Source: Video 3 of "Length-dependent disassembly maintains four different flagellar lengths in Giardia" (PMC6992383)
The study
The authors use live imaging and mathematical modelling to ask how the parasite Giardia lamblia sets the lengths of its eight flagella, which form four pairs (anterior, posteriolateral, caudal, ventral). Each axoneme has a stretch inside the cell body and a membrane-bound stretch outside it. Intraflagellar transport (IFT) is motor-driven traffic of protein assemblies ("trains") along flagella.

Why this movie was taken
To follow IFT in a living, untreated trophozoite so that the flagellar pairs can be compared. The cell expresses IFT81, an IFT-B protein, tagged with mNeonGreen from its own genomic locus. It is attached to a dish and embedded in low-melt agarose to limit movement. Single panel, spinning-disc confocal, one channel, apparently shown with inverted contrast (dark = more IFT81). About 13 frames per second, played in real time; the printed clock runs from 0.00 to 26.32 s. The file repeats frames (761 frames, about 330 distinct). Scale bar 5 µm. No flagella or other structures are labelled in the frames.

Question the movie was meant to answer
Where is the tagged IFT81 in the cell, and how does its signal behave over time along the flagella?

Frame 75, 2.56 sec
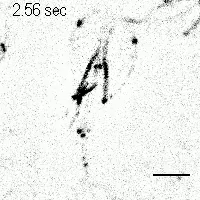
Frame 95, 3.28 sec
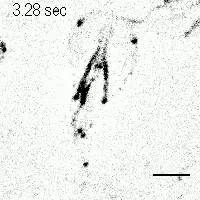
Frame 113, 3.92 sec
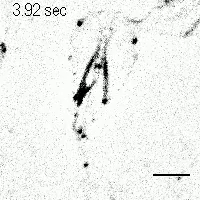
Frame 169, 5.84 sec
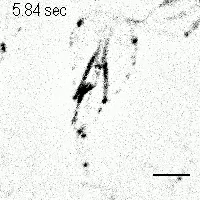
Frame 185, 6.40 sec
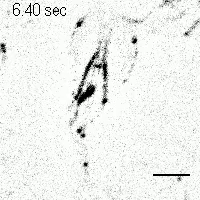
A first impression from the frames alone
A probable flagellum opens slowly and snaps shut at very irregular intervals: stick-slip motion, or a fast beat aliased by the camera. Seen in frames: the rod swings off the heavier track over many frames, stands clear with a visible gap (6.40, 8.40, 18.56, 24.08, 26.32 s), and closes within about one 0.08 s step (6.40 to 6.48 s). The notes record fourteen closures, 0.6 to 5.6 s apart, coming faster after 22.6 s. Established: ventral flagella of attached wild-type cells beat at about 9 Hz (cited in the notes). Inference: this could be elastic loading and release against the agarose, the dish or the cell body, or irregular axonemal dynein activity. The notes dismissed hidden beating because the shape changes smoothly, but that argument is weak. At about 12.5 images per second, a beat only about 0.2 to 1.7 Hz away from 12.5 Hz would also look like a smooth cycle of 0.6 to 5.6 s. A small drift in beat frequency would then explain the long holds. A steady 9 Hz beat would alias to a faster rhythm. Aliasing also needs an exposure short enough not to blur the beat.

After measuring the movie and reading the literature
Agarose-held Giardia flagellum rests, then snaps at intervals
In one gel-embedded Giardia cell, one flagellum (probably ventral) did not beat steadily: fourteen times in 26 seconds it opened gradually and then fired one fast bend toward its tip, at waits of 0.6 to 5.6 seconds, and this is very unlikely to be a trick of the camera's frame rate.

The cause of this behaviour cannot be tested here: every cell was in agarose and nothing was imaged faster. What follows is one flagellum in one cell.

Giardia's ventral flagella normally beat about nine times a second, base to tip. A bright rod in this movie, probably part of a ventral flagellum, does something else. I confirm the first reader's description: fourteen rapid closures in 26 s, 0.56 to 5.6 s apart, each complete in one or two frames. A stricter edge criterion keeps eleven. Between closures the rod opens gradually, at under 0.1 um/s in long holds, and speeds up before release.

Each closure is a travelling bend. In 14 of 14 events it passes 1.35 um along the path before 2.7 um, by 0.91 frames on average, and all 14 exceed the 99th percentile of 130 control times. The rest of the cell stays still. I infer one beat, at most about two, per event; 12.5 images/s cannot count them.

Could a steady fast beat be masquerading as a slow one? Exposure was 30 ms, so a beat near 12.5 Hz would smear over a third of its cycle, and its wave would appear to travel more slowly in longer apparent cycles. Waits differ fourfold between the long and short groups, but bend lag is 0.95 against 0.87 frames. All snaps run one way. Against me: a thresholded edge could jump even when aliased; lag rises weakly with the preceding wait (P=0.11); and two path positions peak a frame later after long waits. These shifts are far smaller than fourfold. I put aliasing at about 3%.

Mechanical loading by the agarose, added to limit beating, is my favoured cause at about 60%. Irregular dynein control is the main rival: losing the central-pair protein PF16 makes Giardia ventral flagella erratic, with 200 ms pauses. A fixed release threshold fits poorly because release position varies. The claimed late acceleration is not significant.

None of three other movies can show the sawtooth at one image a second. One cell in Video 2 holds a flagellar pose for 13 s, then flips irregularly.

The source paper says only that ventral flagella 'continued to beat' and so could not be scored for IFT; Figure 4A's stills fall in the first hold. Nearest is PMC3150270. Left as new is the seconds-long wait before isolated bends without an axonemal knockdown: a new case of a known kind. Imaging at 100 frames/s or more, with and without agarose, would separate the causes.

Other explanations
(1) Fast beat aliased by the camera: about 3%. Against it: exposure is 30 ms at about 13 fps, so a near-12.5 Hz beat is averaged over about 37% of its cycle; simulated mean position then takes 3 frames to fall in a 0.64 s apparent cycle and 21 in a 5.6 s one, versus 1-2 seen. An aliased travelling wave must stretch with apparent period: mean preceding wait differs 4.0-fold between long (n=5) and short (n=8) groups, yet bend lag is 0.95 versus 0.87 frames. All 14 snaps run one way. For it, or weakening my tests: a thresholded edge (80th percentile) in the same simulation also jumps in 1-2 frames; lag has a weak non-significant rise with preceding wait (rho 0.47, P=0.11) and an opposite trend with the next wait (-0.43, P=0.14); in event averages s=2.03 and 4.46 um peak one frame later after long waits. The hold edge width (0.17 um versus 0.23 um for a static axoneme) is compromised by display saturation. (2) Irregular dynein control, low energy, light stress or a tag effect without mechanical catching: about 35%. PF16 knockdown gives slow, erratic ventral beating with 200 ms pauses. (3) Strict stick-slip at a fixed threshold: weakened; release edge varies 2.27-2.64 um in 11 events and tends higher after longer waits (rho 0.61, P=0.06). (4) Stage drift, focus, repeated or spliced frames: under 1%.

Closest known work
PMC3150270 (opened) is nearest: wild-type Giardia ventral flagella beat at 9 Hz base to tip, amplitude 2.04 um; PF16 knockdown makes ventral beating slow (4, later 2.3 Hz) and erratic, with about 200 ms pauses every six to eight beats. Same: ventral flagella, pausing, base-to-tip direction. Different and left as new: no axonemal knockdown, cell in agarose, waits of 0.6-5.6 s before isolated bends, with gradual opening before each. PMC6992383 (source, opened): same movie, says only that beating continues. PMC11148470 (opened): mechanical immobilisation slows and stalls IFT in Leishmania; not beat rhythm. PMC7616081 (opened): Chlamydomonas interbeat noise, more erratic under stress; no seconds-long holds in the passages read. PMC7423358 (abstract only): Chlamydomonas cilium near the oscillation threshold.

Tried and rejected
Aliasing simulation (ideal instantaneous-return beat; 1, 30, 80 ms exposures): rejected as cause, with the threshold-edge caveat. Per-event bend lag, added on re-check: 14 of 14 positive, with weak opposite trends on preceding and next waits. Late acceleration: not significant, P=0.13. Next interval versus trough or peak level: none (P=0.87, 0.64). Whole-cell jerk: none. Repeat at 1 fps: Video 2 related only, Video 1 negative. Kymograph along the flagellum: track-like streaks beyond 3 um, but nearer signal is saturated, so no IFT speeds taken.

